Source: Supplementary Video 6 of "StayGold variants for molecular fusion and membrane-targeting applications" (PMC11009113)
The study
The authors engineer tandem-dimer and monomeric versions of the green fluorescent protein StayGold, then use them to tag proteins and membranes in living cultured cells and film them at high resolution.

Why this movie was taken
It is part of the Golgi imaging. A COS-7 cell expresses two fusions: td5StayGold on a C-terminal region of giantin (labels Golgi membranes) and td8ox2StayGold on β-tubulin (labels microtubules). Far-red microtubule dyes bleached under these conditions, so both targets carry green tags and are recorded in a single channel, shown in grey; colour cannot separate them. No drug treatment is mentioned. One panel, spinning-disk super-resolution microscopy; each frame is a maximum projection of a thin stack (z step 0.5 µm, range 1.5 µm, exposure 200 ms), taken continuously without focus-drift correction. The printed clock (min:s) runs from 00:00 to 03:09; the interval between volumes is not stated. No scale bar.

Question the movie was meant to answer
How do the labelled Golgi membranes and microtubules behave over a few minutes, and how, if at all, are their positions and movements related?

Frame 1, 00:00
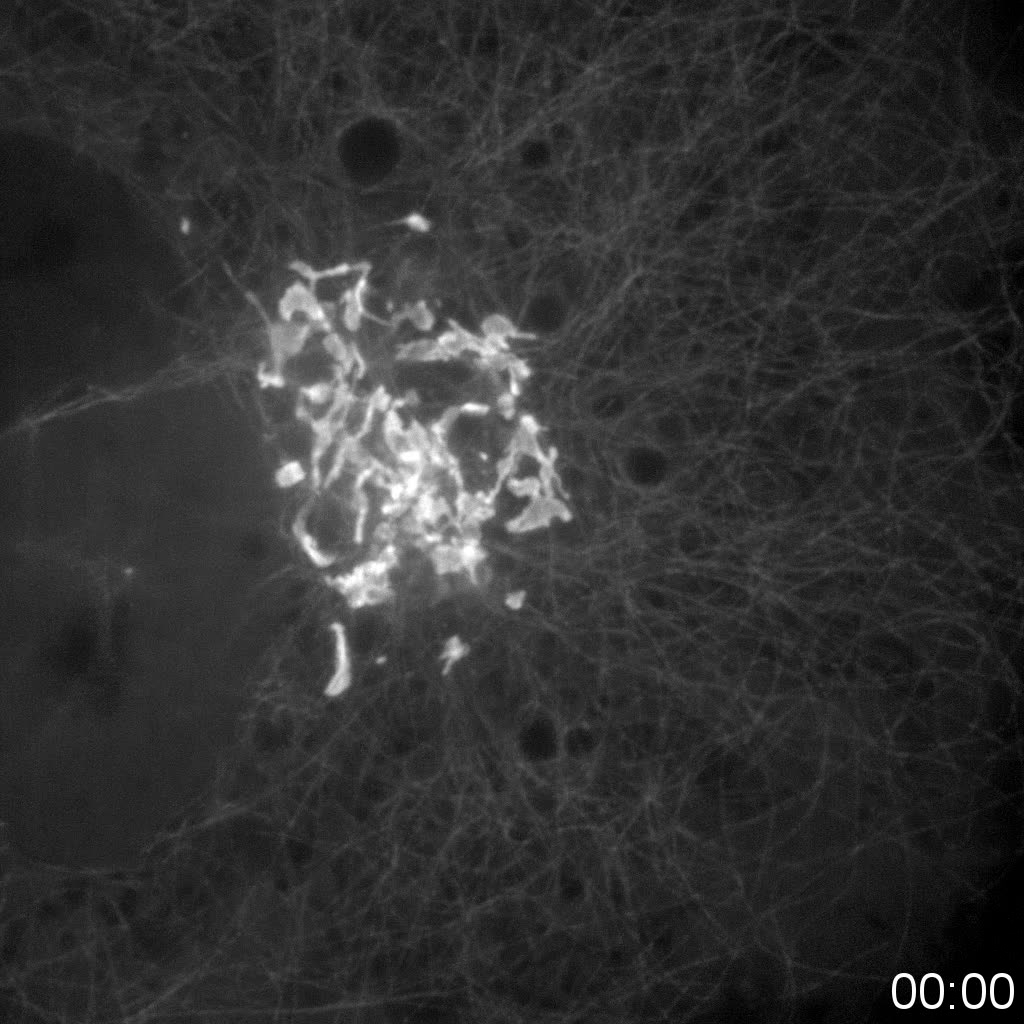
This COS-7 cell is in interphase, with its Golgi gathered beside the nuclear region and an extensive microtubule array filling the cytoplasm. The giantin fragment anchors td5StayGold in Golgi membranes, and tagged β-tubulin builds into the microtubules. With one channel, only shape and brightness separate them: I read the bright plates, ribbons and short tubules as Golgi, and the dim, thin, uniform filaments as microtubules.

From other work, dynein hauls Golgi membranes toward microtubule minus ends near the centrosome, kinesins draw tubules and carriers outward, and the Golgi also nucleates microtubules. The movie can test whether membranes move along filaments, or whether the two shift together.

The Golgi is now an open, branching network with gaps, plus several separate-looking pieces around it, any of which could be joined by links too thin or too far out of focus to see. A few thin processes project from its edges, and may be membrane tubules. Microtubules curve and cross densely out to the periphery. The nuclear region has two domains, each with its own dark, nucleolus-like patch, and a microtubule strand runs along the seam where they meet. They are probably two nuclei or two lobes of one nucleus, so the strand probably lies in the cleft between them. Dark round organelles, perhaps vacuoles or lipid droplets, exclude both labels. No centrosome stands out, and overlap in this projection does not prove contact.

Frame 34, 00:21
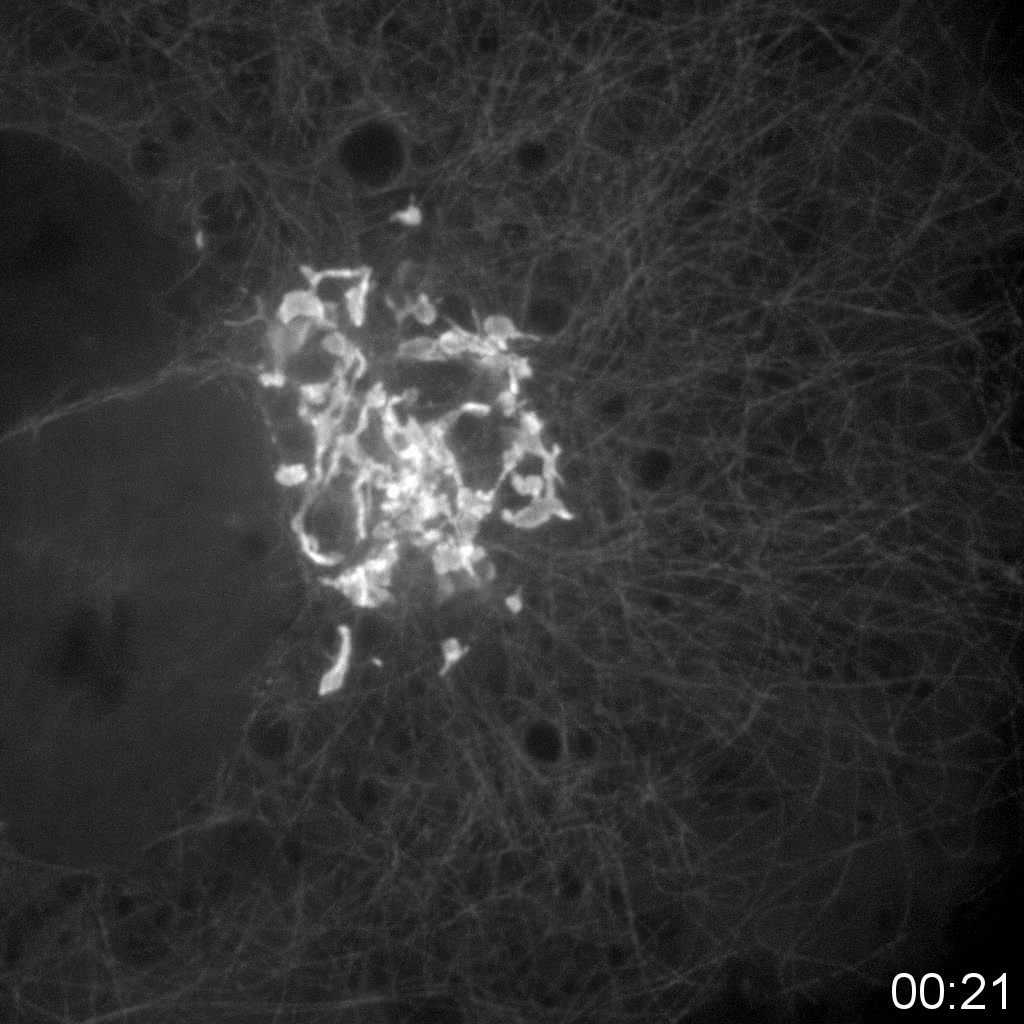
The Golgi keeps its overall layout for 21 seconds while its edges remodel, suggesting a held scaffold with mobile margins. The larger ribbons and openings remain recognisable. At the nucleus-facing edge, a long thin process runs outward along the nuclear border at first. Its middle thins within a few seconds and by about 00:06 the outer part stands apart as a small fragment that lingers nearby, so the tubule has probably broken by scission, though a link too thin to see could remain. From about 00:19 the remaining stub sends a new side branch toward the nucleus, so the change of direction is new growth and not a swing of the old process. Fine projections also appear on the outer ribbon, and a plate on the side away from the nucleus narrows into a curved band, by reshaping or by tilting.

Motor pulling along microtubules, opposed by membrane tension, could produce these changes, but no membrane can be followed along an identifiable filament. A small piece beside the nucleus makes a short early shift, then mostly lingers; a faint filament now lies next to it. A punctum inside one Golgi opening moves about and is lost, through fusion or leaving focus.

Microtubules rearrange locally throughout the cytoplasm, whereas the strand along the nuclear seam persists. The Golgi does not shift with them as one body.

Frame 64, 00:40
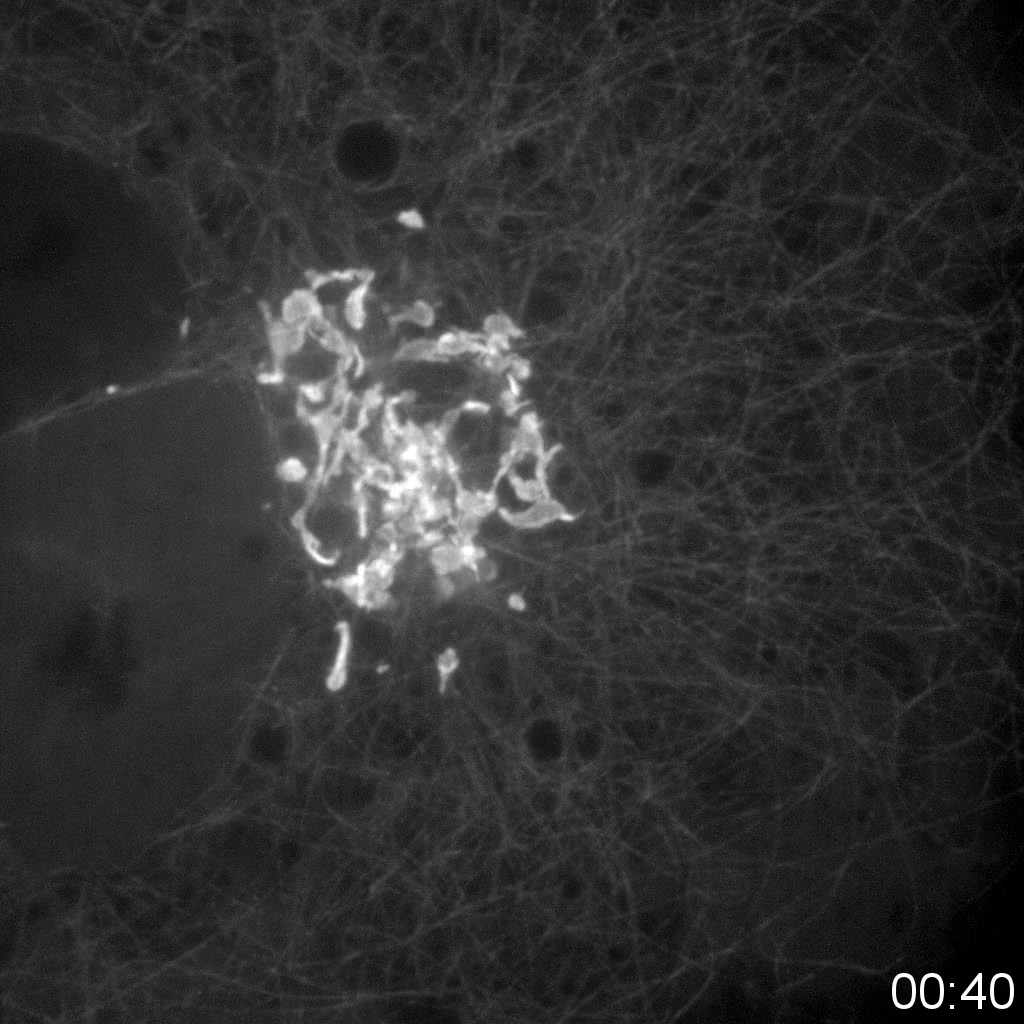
Small Golgi-marked membranes now travel while the main ribbon stays put, and one does so along a visible microtubule track. A bright punctum, probably a giantin-positive carrier, appears at the far end of the strand along the nuclear seam and moves along it toward the Golgi. It creeps at first, then covers most of its distance in the last six seconds or so. Pauses and runs like this suggest intermittent motor engagement. Dynein would explain the inward direction if minus ends lie near the Golgi, but this strand's polarity is unknown.

The small piece beside the nucleus that had lingered also departs late, shifting along the nuclear border toward the strand. The faint filament beside it earlier may be its track.

The Golgi's thin processes prove short-lived: the branch reaching toward the nucleus withdraws within about four seconds, regrows briefly near 00:36 and is gone again, leaving a short spike, and a fine projection on the outer ribbon is lost, by retraction, detachment or loss of focus. The larger ribbons and openings persist, so the scaffold appears more firmly held than its margins or detached pieces.

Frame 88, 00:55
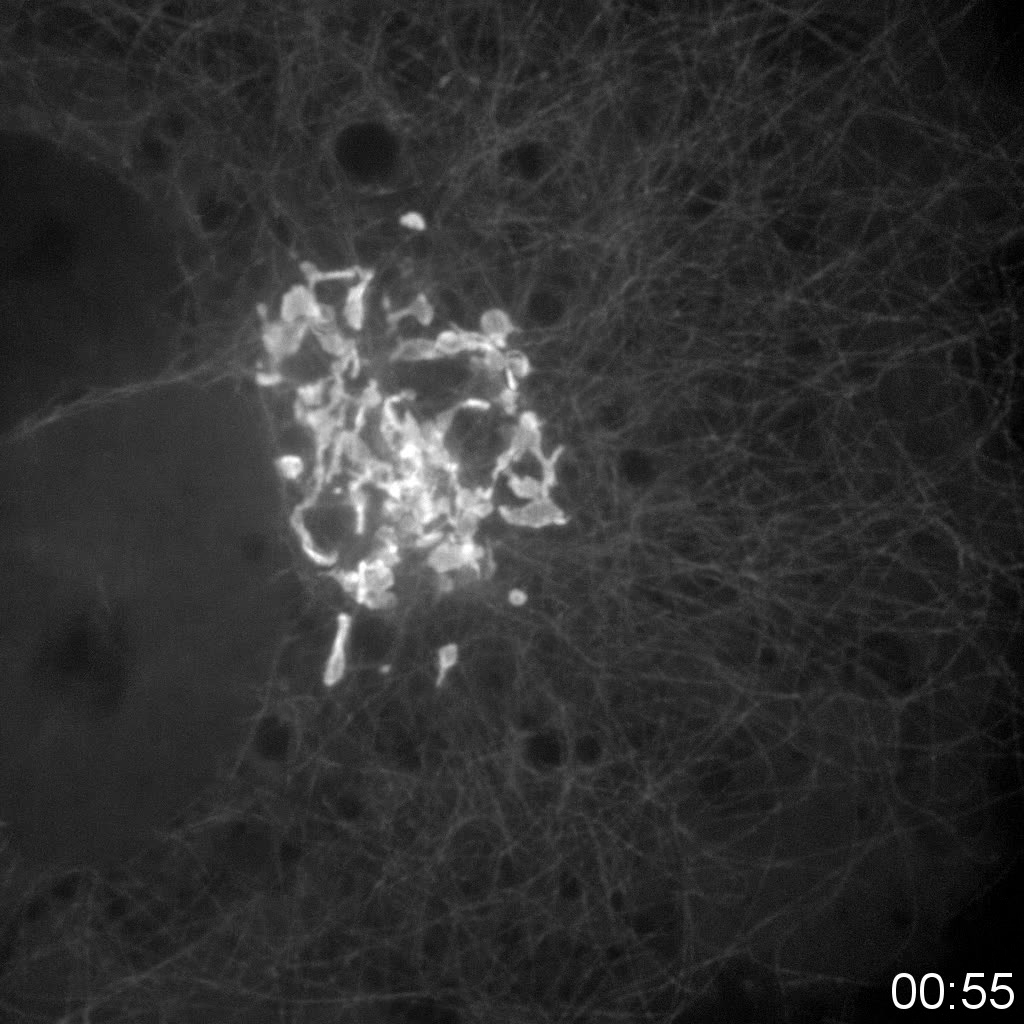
The two Golgi-marked carriers beside the nuclei stop being traceable, and neither can be seen reaching the ribbon. The punctum on the seam strand pauses for a few seconds, shifts slightly toward the Golgi at 00:47 and then holds. The small piece from the nuclear border approaches the same strand and disappears by 00:45; the remaining punctum dims by 00:51 and is gone by 00:53. The two may have met, but detachment, leaving focus or a fast unresolved run fit equally well. The microtubule strand persists, so losing the cargo did not require losing the track.

The main scaffold again holds while its free margins remodel. The outer plate's pointed tip shortens, as expected if membrane tension overcomes a weakening pull, and a small detached piece between the upper ribbons develops arms, by reshaping or tilting. A tiny punctum beside the nucleus comes up against a round Golgi body at 00:42, then vanishes there. A similar punctum sits just across the adjoining ribbon from about 00:47 to 00:55, so passage under the ribbon is as likely as docking or fusion. The detached tubule lying apart from the ribbon creeps slightly toward it, with no identifiable track.

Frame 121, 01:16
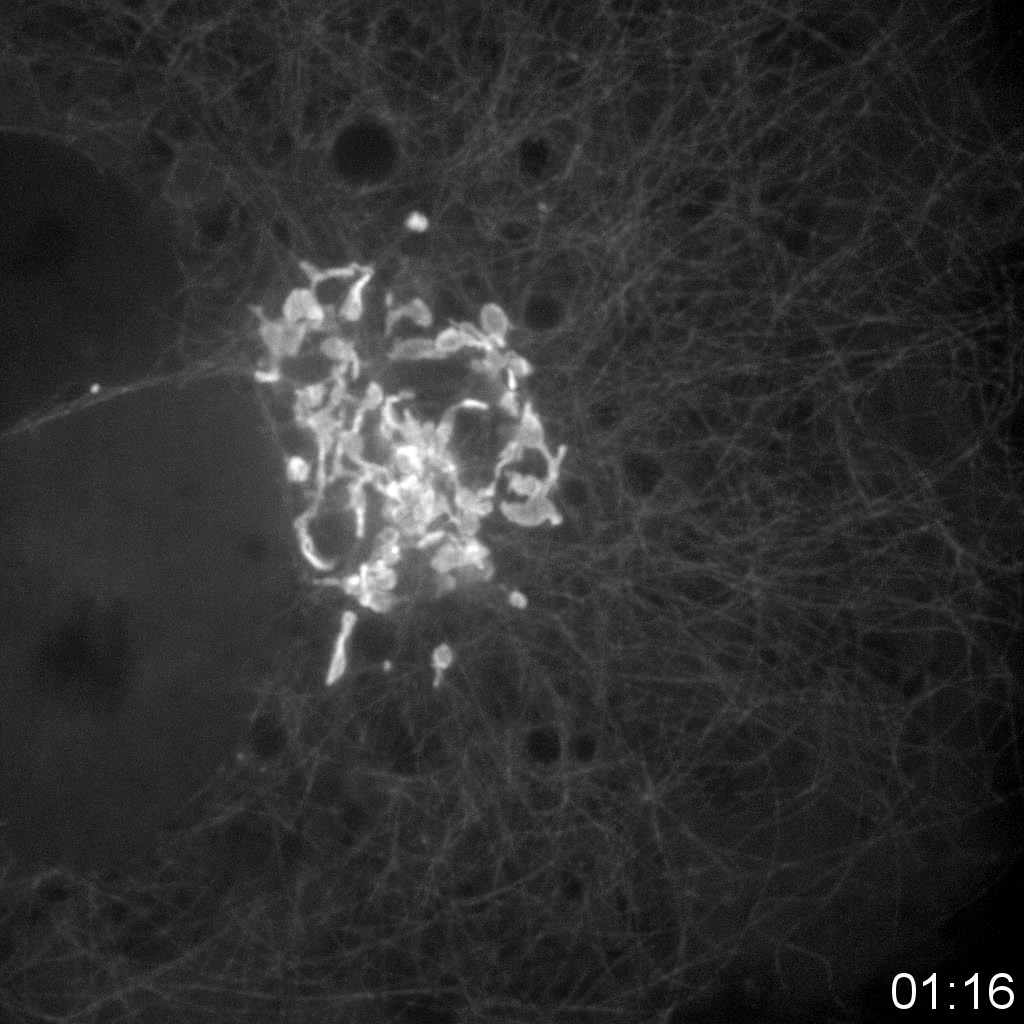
A Golgi-marked carrier is again stationed at the microtubule strand along the nuclear seam, but it soon parks. A punctum appears beside the strand at 00:59, close to where the last one was lost, is drawn out along the strand at 01:01–01:03 while shifting slightly away from the Golgi, and then holds almost still from 01:05 through 01:16. It may be one of the lost carriers returning to focus or a new arrival; its approach is not seen. In a purified system, opposing motors stretch vesicles during a tug-of-war before reversals (PMC10662051), which would fit the drawn-out shape and the stall, but movement during the stack could also smear it, and a tether is possible. A track alongside is therefore not enough to ensure transport.

At the Golgi's lower, nucleus-facing edge, a short spike lengthens from about 01:05 into a thin process pointing toward the nucleus. Motor pulling or attachment to a growing microtubule end could draw out such a tubule, but no filament is resolved at its tip. A faint projection on the opposite lower margin is lost meanwhile, so extension and loss are local, not Golgi-wide.

The round body beside the nucleus keeps its place, and the main ribbons hold while surrounding microtubules rearrange.

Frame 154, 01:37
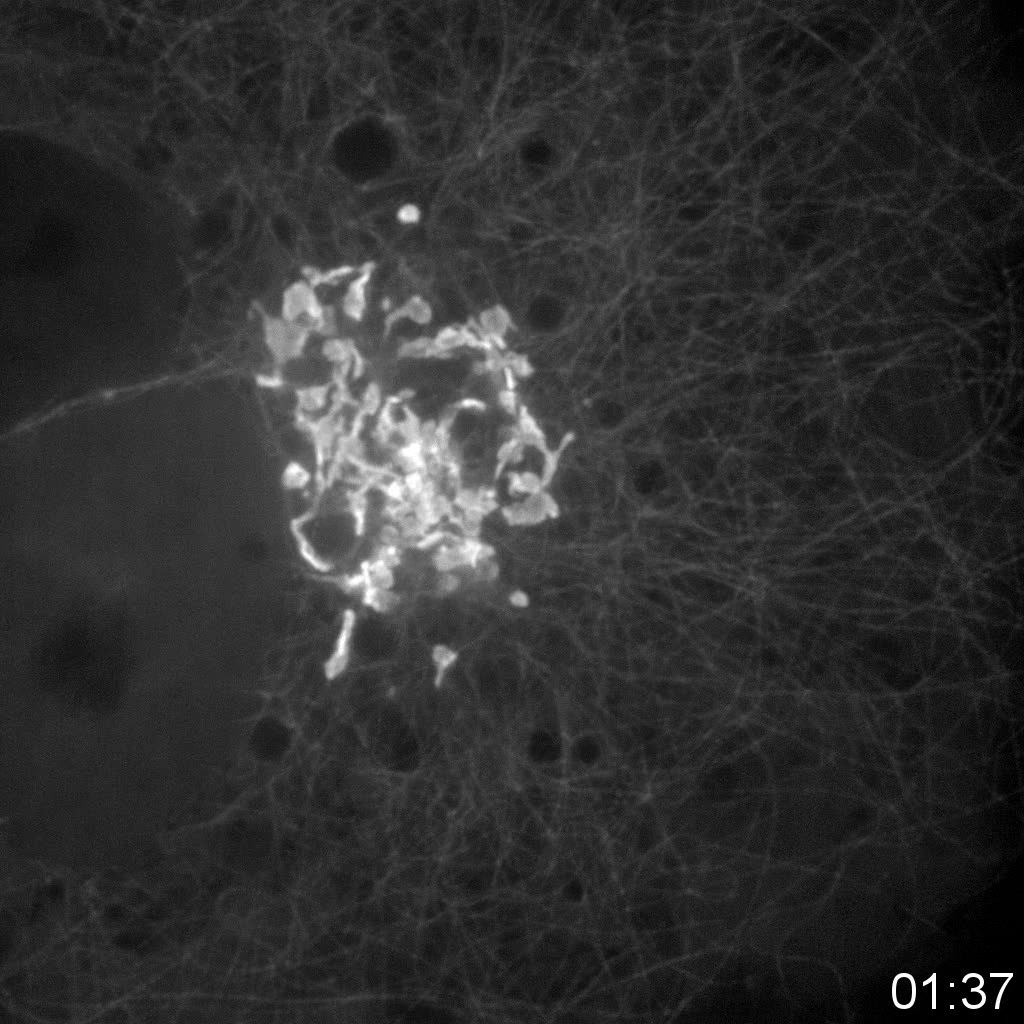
The Golgi-marked carrier on the strand along the nuclear seam stays almost parked, then dims. Through about 01:22 it holds still, then creeps a short way toward the Golgi and is only faintly visible by 01:37. The strand remains sharp, so a large focus shift is unlikely, but the carrier is smaller than the cleft around it and could have moved partly out of the imaged slab on its own. The slow creep could be a weakly engaged motor or the strand itself shifting.

The thin process at the lower, nucleus-facing edge persists to about 01:29, then shortens to a stub, so whatever drew it out did not hold it. Membrane tension probably pulled it back once the tip was released. On the opposite margin, the outer ribbon's arm reaches slightly farther into the microtubule-rich cytoplasm, with no track resolved at its tip.

The detached body beyond the upper ribbons becomes compact and edges away from the Golgi, while the lower detached piece becomes angular. The main ribbons hold.

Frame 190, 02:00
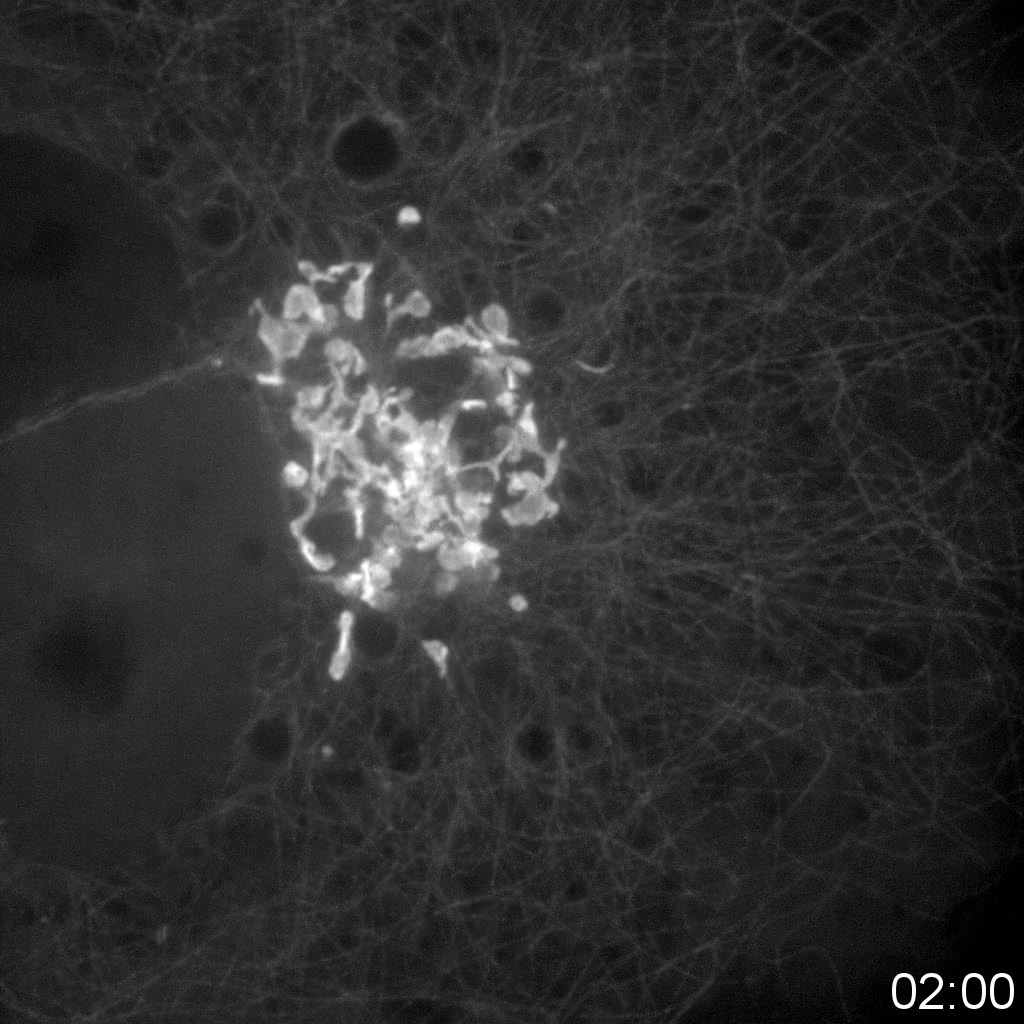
The Golgi now appears to release a tubular carrier outward. By 01:56 the upper outer ribbon has sent a thin tubule into the microtubule-rich cytoplasm; by 01:58 its base seems to have parted from the ribbon, and by 02:00 a short, curved piece lies just beyond. Extension and separation within seconds suggest kinesin-like pulling along a microtubule followed by scission. No track can be singled out, though, and a link too thin to see could remain. An earlier thin process from the same region, longest at 01:45–01:47, shortens back and is gone by 01:52, so not every tubule yields a carrier.

Inside the Golgi, a branch of the outer ribbon swings across an opening and seems to bridge to the central mass from about 01:52. Tubule fusion could reconnect the ribbon this way, but overlap is possible.

On the strand along the nuclear seam, the parked carrier brightens again by 01:43, blurs around 01:50, and then, from 01:56, runs along the strand to its Golgi end by 02:00, covering about a third of the Golgi's width in some four seconds. This is a second run on the same track after nearly a minute of waiting, which fits a carrier that stayed attached while its motors were stalled. Below the Golgi, a tiny punctum that had lain between two detached pieces drifts away from the ribbon and is lost by 01:43; a similar one is parked beside the nuclear border from 01:47. The main scaffold holds.

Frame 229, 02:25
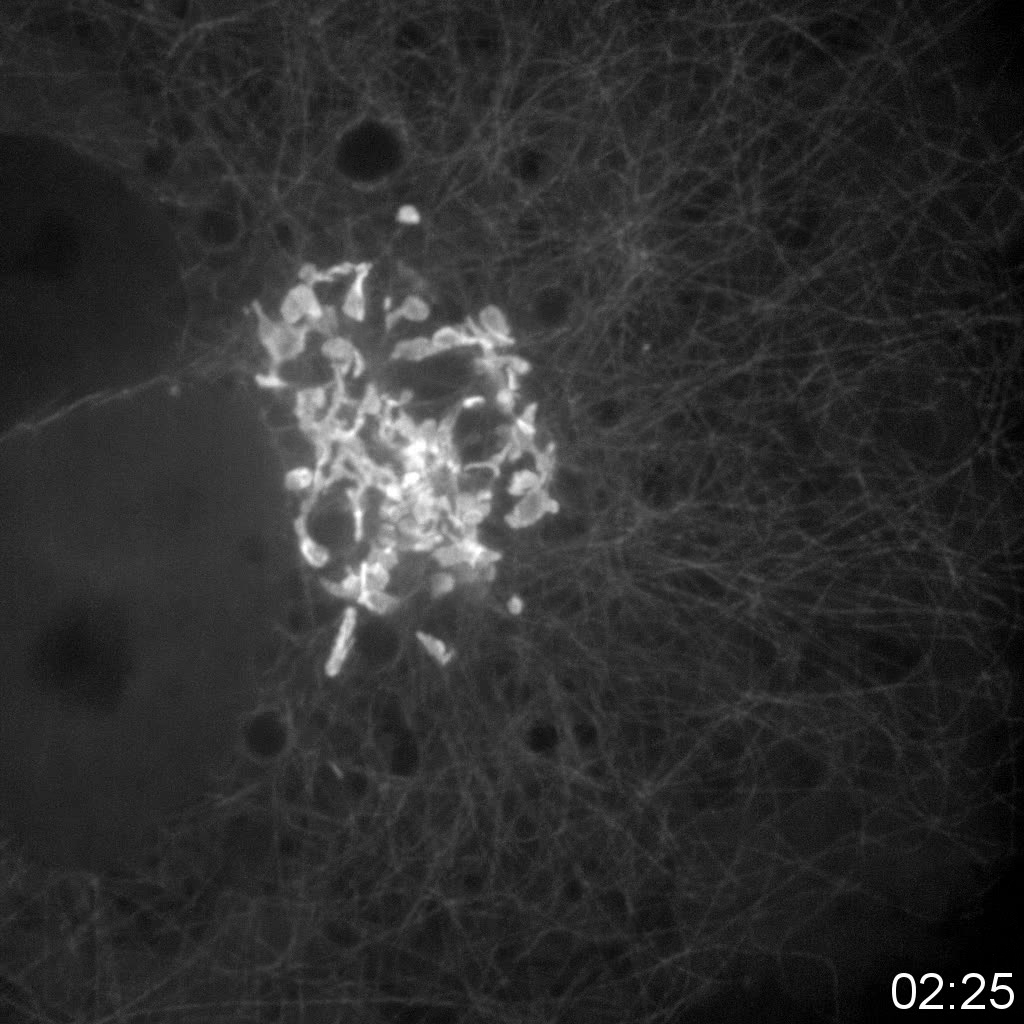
The Golgi's released tubule behaves as a free carrier, supporting scission rather than a hidden link. Through 02:10 it stays near its release site, straightening, kinking and bending, as a flexible membrane pulled unevenly might, and it is gone by 02:11. In that same stack a faint, straight streak lies just beyond the site, pointing toward a place where many microtubules converge. By 02:13 a bright, straight rod lies in line with it at the convergence, then shortens to a spot by about 02:19. This could be one fast run along an aligned microtubule followed by arrest, but with one stack every 1.9 seconds the identity is not proved. A second short streak near the same place heads back toward the Golgi and is faint by 02:21.

Inside the Golgi, the new bridge sprouts a straight, thin tubule by about 02:06 that spans the opening to the upper ribbon by 02:11, yet is gone by 02:13. Such fast, straight extension suggests motor pulling; retraction or detachment could end it. The outer ribbon's arm shortens later.

The carrier on the nuclear-seam strand reverses. It falls back from the Golgi end by 02:02–02:04, slips to the strand's side over the edge of one nucleus, blurs, and is sharp again there from 02:21 to 02:25, now parked. The main scaffold still holds.

